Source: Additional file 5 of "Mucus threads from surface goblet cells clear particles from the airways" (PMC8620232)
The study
The authors film mucus on live airway explants from newborn wild-type and CFTR-deficient (cystic fibrosis) piglets and from weaned pigs, and ask where different mucus structures come from, how they are transported by cilia and what part they play in clearing particles.

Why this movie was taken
It is a higher-magnification look at mucus made by two sources, on a newborn wild-type piglet trachea. A piece of trachea was opened, pinned in a dish with the luminal surface exposed, covered with Krebs-glucose buffer and imaged through a 20× water immersion objective with a colour camera. Two fluorescent lectins were added to the live tissue: UEA1 (red), which stains mucus from surface goblet cells, and LTL (green), which stains mucus from submucosal glands. The authors call the gland-made strands bundles, and goblet cell mucus formations thicker than 2 µm assemblies. Single panel; no clock or scale bar is visible in the frames supplied, and frame interval and playback speed are not stated.

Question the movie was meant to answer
How do the red-stained and green-stained mucus move on the airway surface, and do they interact?

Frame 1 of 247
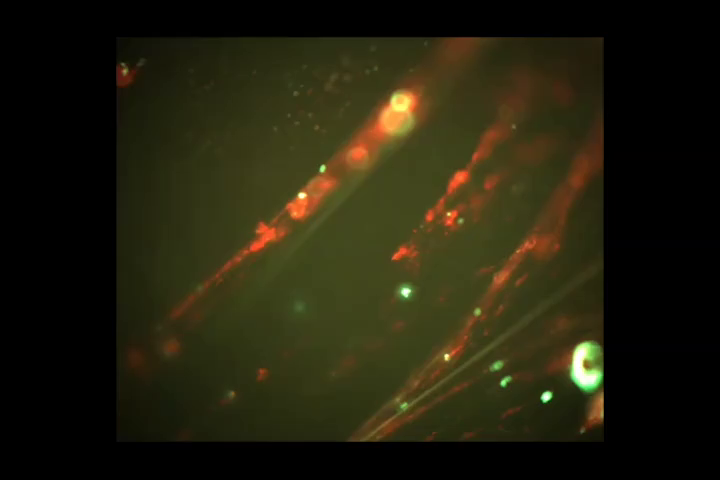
The luminal surface of this newborn wild-type trachea carries mucus from two sources. Goblet cells in the surface epithelium secrete mucus that UEA1 labels, and submucosal glands beneath it secrete LTL-labelled mucus through ducts. In pig airways, gland mucus is known to be rich in MUC5B and to emerge as long bundles, while goblet cells mainly supply MUC5AC. Ciliated cells, unlabelled here, normally propel both toward the larynx. The experiment asks whether the two mucus types travel separately or catch on each other.

Goblet cell mucus has already gathered into several long, roughly parallel assemblies, lumpy and uneven, with small fragments between them. Their shared alignment suggests stretching along a common transport axis, though one frame cannot show movement or its direction. Gland mucus appears as thin, straight, faintly LTL-stained bundles: one beside the largest assembly, another converging with goblet cell mucus at the lower edge of the field. That closeness hints at contact, but overlap at different depths could look the same. Compact LTL-positive bodies and a bright ring are probably gland mucus clumps, shed cells or, for the ring, possibly a duct opening. Rounded bodies within the largest assembly carry both signals, perhaps trapped cells or mixed mucus.

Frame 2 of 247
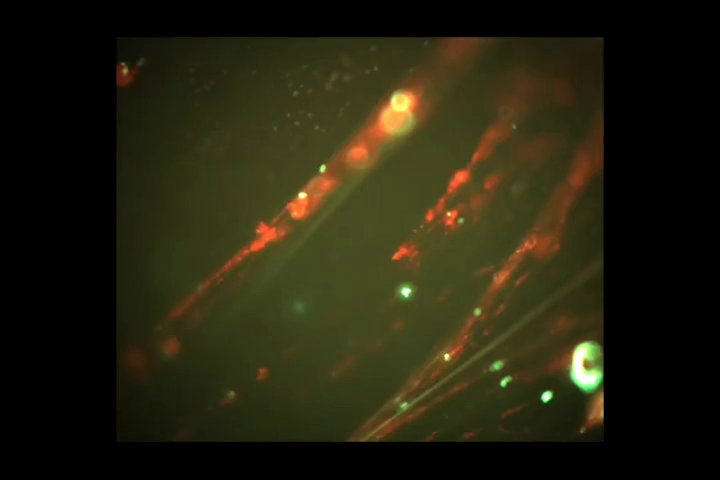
Neither mucus type visibly moves over this single frame step. The goblet cell assemblies keep their outlines and spacing, and the fragments at the free end of the middle assembly stay in place. The thin LTL-stained gland bundles hold their course beside the goblet cell mucus, and the compact LTL-positive bodies are also still. The slight difference in how distinct the bundle beside the largest assembly looks is too small to count as movement.

This stillness does not show that ciliary transport has stopped. The frame interval is unknown, so slow transport could be undetectable in one step. Alternatively, the assemblies may be held back, perhaps by strands still attached to goblet cells or by gland bundles anchored in their ducts, while cilia beat beneath them. Coordinated displacement of both mucus types in later frames would support mechanical coupling, and one sliding past the other would argue against a firm attachment.

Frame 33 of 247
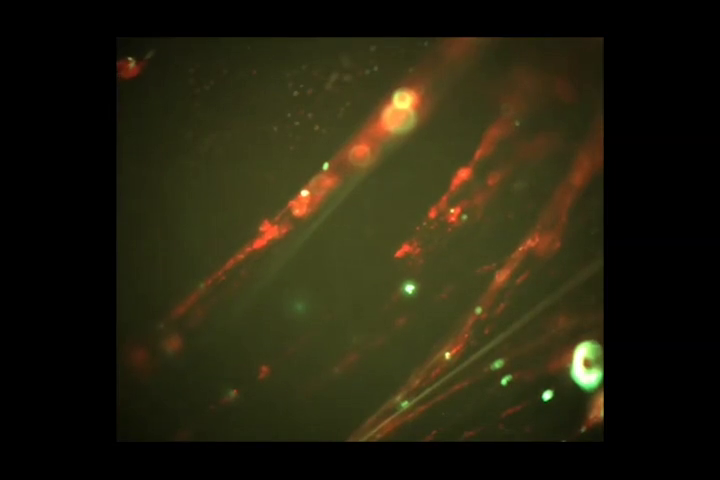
Goblet cell mucus is now moving slowly along its own long axis, as expected if cilia propel it, so the assemblies do lie along the direction of transport. The largest assembly and its embedded rounded bodies advance together, keeping their spacing, so they behave as one cohesive piece. The middle assembly and its loose fragments move about as far, while the compact LTL-positive body near them goes slightly further. Nearby faint specks stay put, which argues against simple stage drift.

Transport is uneven. The small UEA1-stained clump at the far edge travels furthest. The lowest assembly moves only about half as far as the largest where it lies beside the converging gland bundle, and somewhat further at its downstream bend. An LTL-positive body on that bundle makes the same small step, and the bundle itself edges very slightly sideways, so gland and goblet cell mucus here move together. This fits the two being attached, with the bundle restraining the assembly, but locally weaker ciliary drive could slow both. The bundle beside the largest assembly holds its line, and is too faint to tell whether it slides lengthwise. The LTL-positive ring moves as little as the mucus around it, which says neither that it is anchored nor what it is.

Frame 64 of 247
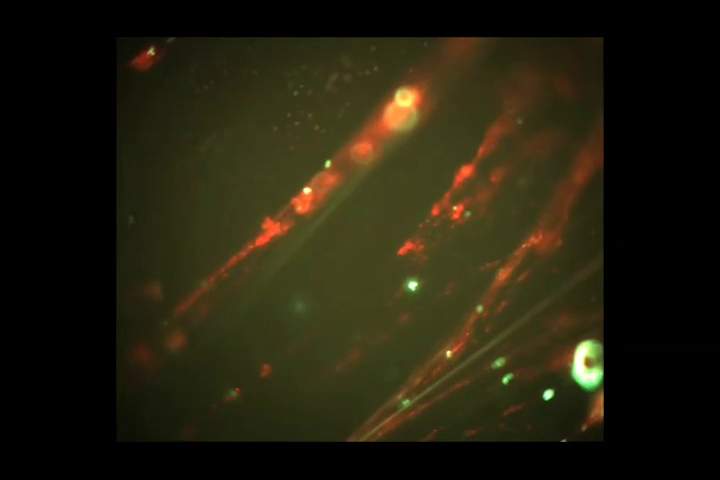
The goblet cell mucus keeps creeping along the same axis, with no sign that the large assemblies are breaking free. The largest assembly carries its embedded rounded bodies forward with little change in their spacing, and the middle assembly's fragments keep pace with it, so cohesion and slow transport both persist. Faint specks beside the largest assembly still hold position.

Small pieces travel much faster. The UEA1-stained clump at the far edge, with its LTL-positive spot, covers several times the assemblies' distance, so both mucus types can move as one unit. A blurred UEA1-stained fragment also enters beside the trailing end of the largest assembly and outpaces it before slowing. Cilia or the fluid they drive therefore probably still work nearby, while the long assemblies are held back by attachments or drag.

The lowest assembly is being drawn out. Its downstream bend keeps up with the middle assembly, but the stretch beside the converging gland bundle moves only about half as far, in step with nearby LTL-positive bodies. A pull on a held upstream part would do this, although ciliary drive that strengthens downstream could too. The bundle again edges slightly sideways, so it is not fixed.

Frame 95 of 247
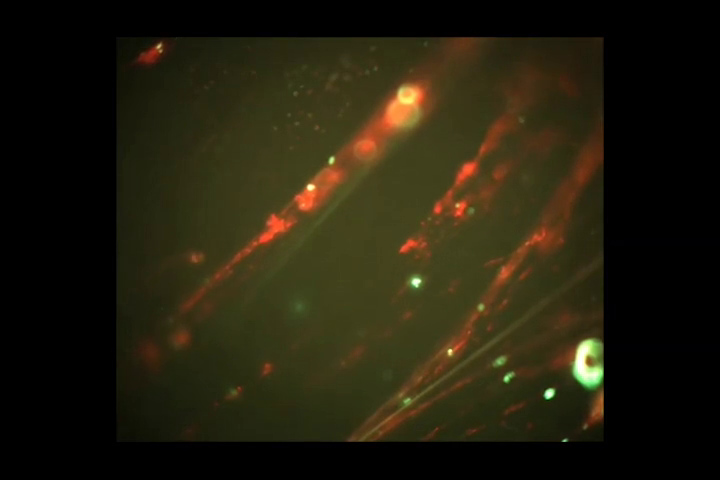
A UEA1-stained fragment near the tail of the largest assembly, the blurred one that entered earlier, stalls and then surges forward as it sharpens, suggesting release from a tether or entry into faster flow. It then covers in a few frames several times the distance the assembly creeps over the whole interval.

The assemblies themselves still creep, but no longer uniformly. The tail of the largest assembly advances about twice as far as the rounded bodies at its front, so it is beginning to shorten, while the middle assembly keeps pace only with that front. In the lowest assembly the opposite happens: the bend advances further than the part near the gland bundle, stretching it. LTL-positive bodies there make the same small steps as the UEA1-stained strands next to them. This fits mechanical coupling or restraint by the converging bundle, but weak local ciliary drive affecting both would look the same. The small clump at the far edge has slowed to roughly twice the assemblies' rate, still carrying its LTL-positive spots.

The LTL-positive ring inches along with its neighbours, so it is probably not anchored. The lower gland bundle keeps edging sideways. Faint unevenness along the bundle beside the largest assembly creeps forward at about the assembly's pace, so this bundle may be sliding lengthwise with it, although glow from the assembly could contribute.

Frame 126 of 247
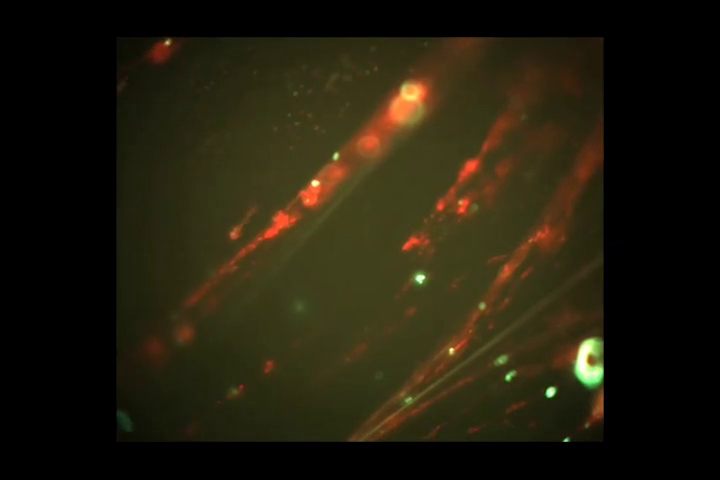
A fragment of goblet cell mucus beside the largest assembly shows that transport differs over very short distances. Its compact head, initially trailing a faint UEA1-stained tail, advances quickly and then slows, while the tail swings round until it points forward along the transport axis. The tail is therefore carried past its own head, probably because the head drags on the epithelium or a fine tether while the tail sits in faster ciliary flow. A loose strand changing depth and tumbling in shear could look similar. Even slowed, the head outpaces the assembly, and the two do not visibly join.

The assemblies keep creeping forward intact. The middle and rear of the largest one still gain on its front, and the part of the lowest one near the gland bundle and its neighbouring LTL-positive bodies still move least. The clump at the far edge goes somewhat further than the largest assembly, changing shape but keeping its LTL-positive spots. A faint UEA1-stained tail now shows behind it, so it leads a strand. Late in the interval an LTL-speckled fragment enters behind this clump and a blurred LTL-positive body enters from the upstream corner, both moving fast, so faster transport is not limited to UEA1-stained pieces. The gland bundles hardly shift sideways.

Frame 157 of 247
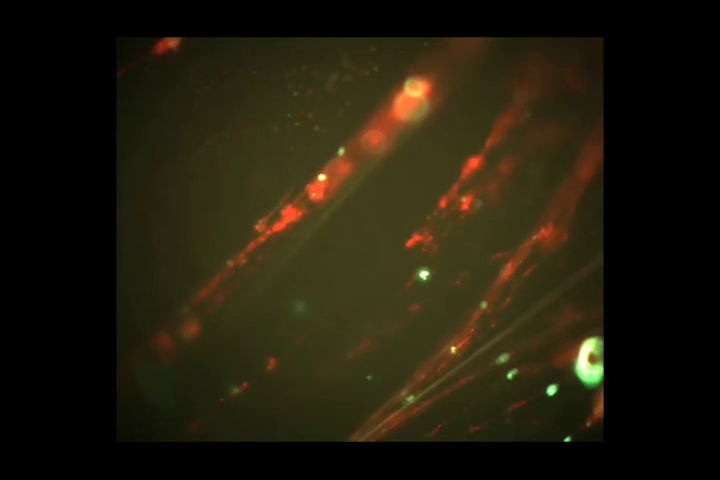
The rear of the largest assembly surges. Its UEA1-stained tail advances almost twice as far as the rounded bodies at the front, so the assembly is shortening as mucus is pushed up behind a slower front. The middle assembly and the LTL-positive body near it do not speed up, so the cause is local: probably stronger ciliary flow along the rear, or release of attachments there.

The surge comes as the loose fragment of goblet cell mucus slants in beside this same stretch. The fragment first moves much faster than the assembly, then slows until the two nearly match speed, with its UEA1-stained tail alongside. Adhesion or entanglement would explain this and is a way assemblies could grow, but slower flow close to the assembly, or overlap at different depths, could look similar. At the far edge, the LTL-speckled fragment overtakes the clump's tail, reaches the slower clump and can no longer be told apart from it, so it has joined the clump or passed over or under it.

The blurred LTL-positive body crosses the upstream corner steadily and fades, probably leaving focus. Another small one drifts slightly backward as it sharpens, perhaps settling through a local return flow in the buffer. Near the converging gland bundle both mucus types keep their small, steady steps, and the bundle barely shifts.

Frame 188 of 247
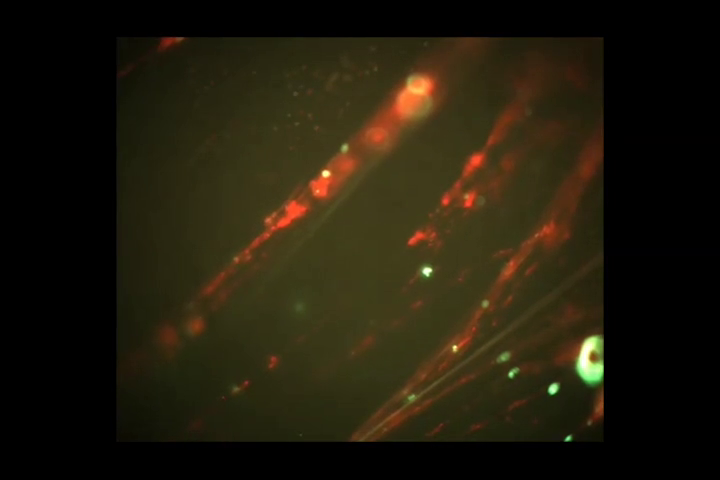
Goblet cell mucus settles back to a slow creep along the same axis after the surge at the rear of the largest assembly. The rear still moves nearly twice as far as the rounded bodies at the front, so the assembly continues to shorten, perhaps because the front meets more drag.

The loose fragment has not locked onto the assembly. It closes on the large clump ahead of it and moves nearly twice as far over this interval, until it lies against that clump. Mucus strands probably slide past each other here, at most weakly stuck, or lie at different depths. At the far edge the clump creeps on with its tail stretched out behind it, and the tail's upstream part lags, which suggests that the strand is held farther back.

Transport remains weakest toward the gland bundle, where UEA1-stained strands and LTL-positive bodies creep together. Short UEA1-stained fragments farther upstream also move little, although no bundle visibly holds them. Restraint by the bundle therefore cannot explain all the slow transport; weaker ciliary drive or fine attachments to the epithelium are likely contributors. The small, backward-drifting LTL-positive body disappears, probably leaving focus. The lower gland bundle shifts sideways only slightly.

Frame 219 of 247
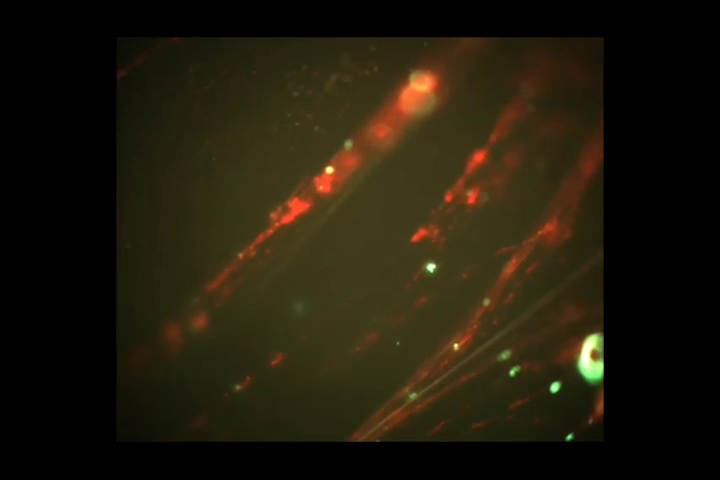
The far-edge clump pulls out of the field, drawing its thin UEA1-stained tail taut behind it. The tail's upstream end advances only slowly at the edge while the clump leaves, so the strand was probably still held, or dragged, farther back; a tether cannot be seen directly.

The rest of the goblet cell mucus keeps creeping along the same axis. The loose fragment beside the largest assembly, now lying against it, moves only slightly faster. Slower local flow or weak adhesion could explain this, but lasting attachment remains unproven. The assembly's rear gains little on its front, so the shortening has slowed. Faint unevenness along the gland bundle beside it again creeps forward at a similar pace, as if the two slide together, though glow from the assembly may contribute.

Upstream transport is patchy: one short UEA1-stained fragment moves about as far as the largest assembly and elongates, while its near neighbour, which carries an LTL-positive spot, goes less far. Fine attachments or local differences in ciliary drive could cause this. Near the converging gland bundle, both mucus types still make only small steps together, and the bundle itself now visibly shifts sideways toward the lowest assembly, most at its downstream end. It is therefore moving with the surrounding mucus while its upstream part lags.

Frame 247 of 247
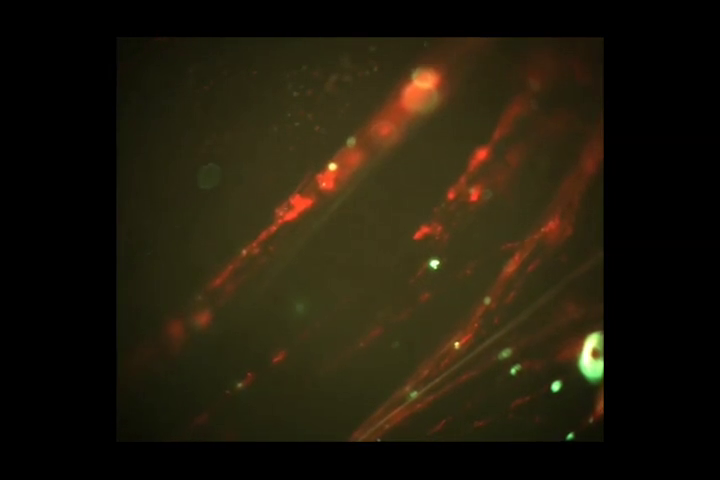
The tail left behind by the far-edge clump suddenly runs forward. After hanging near the edge, its whole visible length accelerates and passes out of the field more than ten times faster than the assemblies creep. That is what release or breakage of a strand held farther upstream would do, although a gust of faster flow could do the same.

A gust is a real alternative, because an LTL-positive body enters at the same time upstream of the largest assembly and travels steadily along roughly the same axis, covering about thirty times the assembly's distance. It swells and dims as it goes, probably because it is leaving focus, so it may be riding in buffer above the mucus rather than on the cilia. Small, loose pieces thus still far outrun the long assemblies.

The largest and middle assemblies creep on together, and the loose fragment moves only slightly faster than the largest. Near the converging gland bundle, both mucus types again move roughly half as far, and the bundle continues to edge sideways with them. This shared movement is the best evidence for interaction here, since bundle and goblet cell mucus travel as a group. Slow flow common to both remains possible, because no strand is seen catching or pulling another.

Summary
Goblet cells in the surface epithelium supply UEA1-stained mucus, glands supply LTL-stained mucus, and ciliated cells propel both. No clock is shown, so times are frame numbers. Through all 247 frames, the long goblet cell assemblies creep along one axis, parallel to their length, while specks on the background stay put. They do not move as rigid rods. The rear of the largest assembly travels about one and a half times as far as its front, mostly through a surge around frames 120–150, so it shortens. The lowest assembly moves least beside the converging gland bundle, about half as far as the middle assembly, and further at its downstream bend, so it lengthens. LTL-positive bodies near that bundle make the same small steps.

Small pieces usually go faster. A far-edge goblet cell clump carrying LTL-positive spots draws out a long tail, which lags and then suddenly runs forward after about frame 221. A loose fragment stalls, surges by frame 95, swings its tail forward by frame 126, and then slows against the largest assembly. LTL-positive bodies cross rapidly around frames 120–160 and after frame 219. Transport therefore continues nearby while long mucus is slowed, probably by attachments, drag or weaker local ciliary drive. These cannot be separated here, because cilia and tethers are not visible.

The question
Partly. Both types move in the same direction, and goblet cell mucus clearly moves slowly along its length (compare frames 1, 33, 126 and 247). The gland bundles are not fixed either. The lower one edges sideways by about its own width, most at its downstream end, and an LTL-positive body on it keeps pace with the lowest assembly. Faint unevenness along the bundle beside the largest assembly creeps forward at nearly the assembly's pace, so that bundle probably slides too, although glow from the assembly could contribute.

Some association is visible: LTL-positive spots travel with UEA1-stained clumps (frames 1–188), and the lower bundle, nearby LTL-positive bodies and goblet cell mucus share slow motion throughout. However, no bundle visibly catches, pulls or releases an assembly. In other piglet trachea work, UEA1-stained mucus reaches from goblet cells onto gland bundles and coats them, bundles move at different speeds along their length, and they move more slowly than beads in the surface liquid, which led those authors to propose goblet cell anchors [PMC5596833]. The uneven motion here fits that idea, but overlap at different depths or shared slow flow would look similar.

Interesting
1. *One assembly shortens while another stretches.* By frame 247 the spacing between the largest assembly's bright spot and its front bodies has shrunk by roughly 8%, and the lowest assembly between the gland bundle and its bend has lengthened by roughly 12%. Drag at the front of one and restraint upstream on the other could explain this. I am fairly sure of the lengths in projection, but a tilt would also change them. Timed z-stacks with beads in the mucus would test this.

2. *Held strands seem to let go.* The fragment that stalls and then surges (frames 62–95) and the clump's tail that lags and then runs forward (after about 221) both look like release from fine tethers. Gusts of local flow are a real alternative, because an LTL-positive body speeds through as the tail runs. Bead tracking at known heights, with ciliary beat imaging, could separate flow from attachment.

3. *The LTL-positive ring travels.* It advances as far as neighbouring LTL-positive bodies, so it is probably not a fixed duct opening but a mucus clump, shed cell or coated bubble. I am fairly sure it moves, but not what it is. The rounded bodies carrying both signals may also be cells. DNA and membrane dyes, epithelial and leukocyte markers, and depth imaging would help identify both.

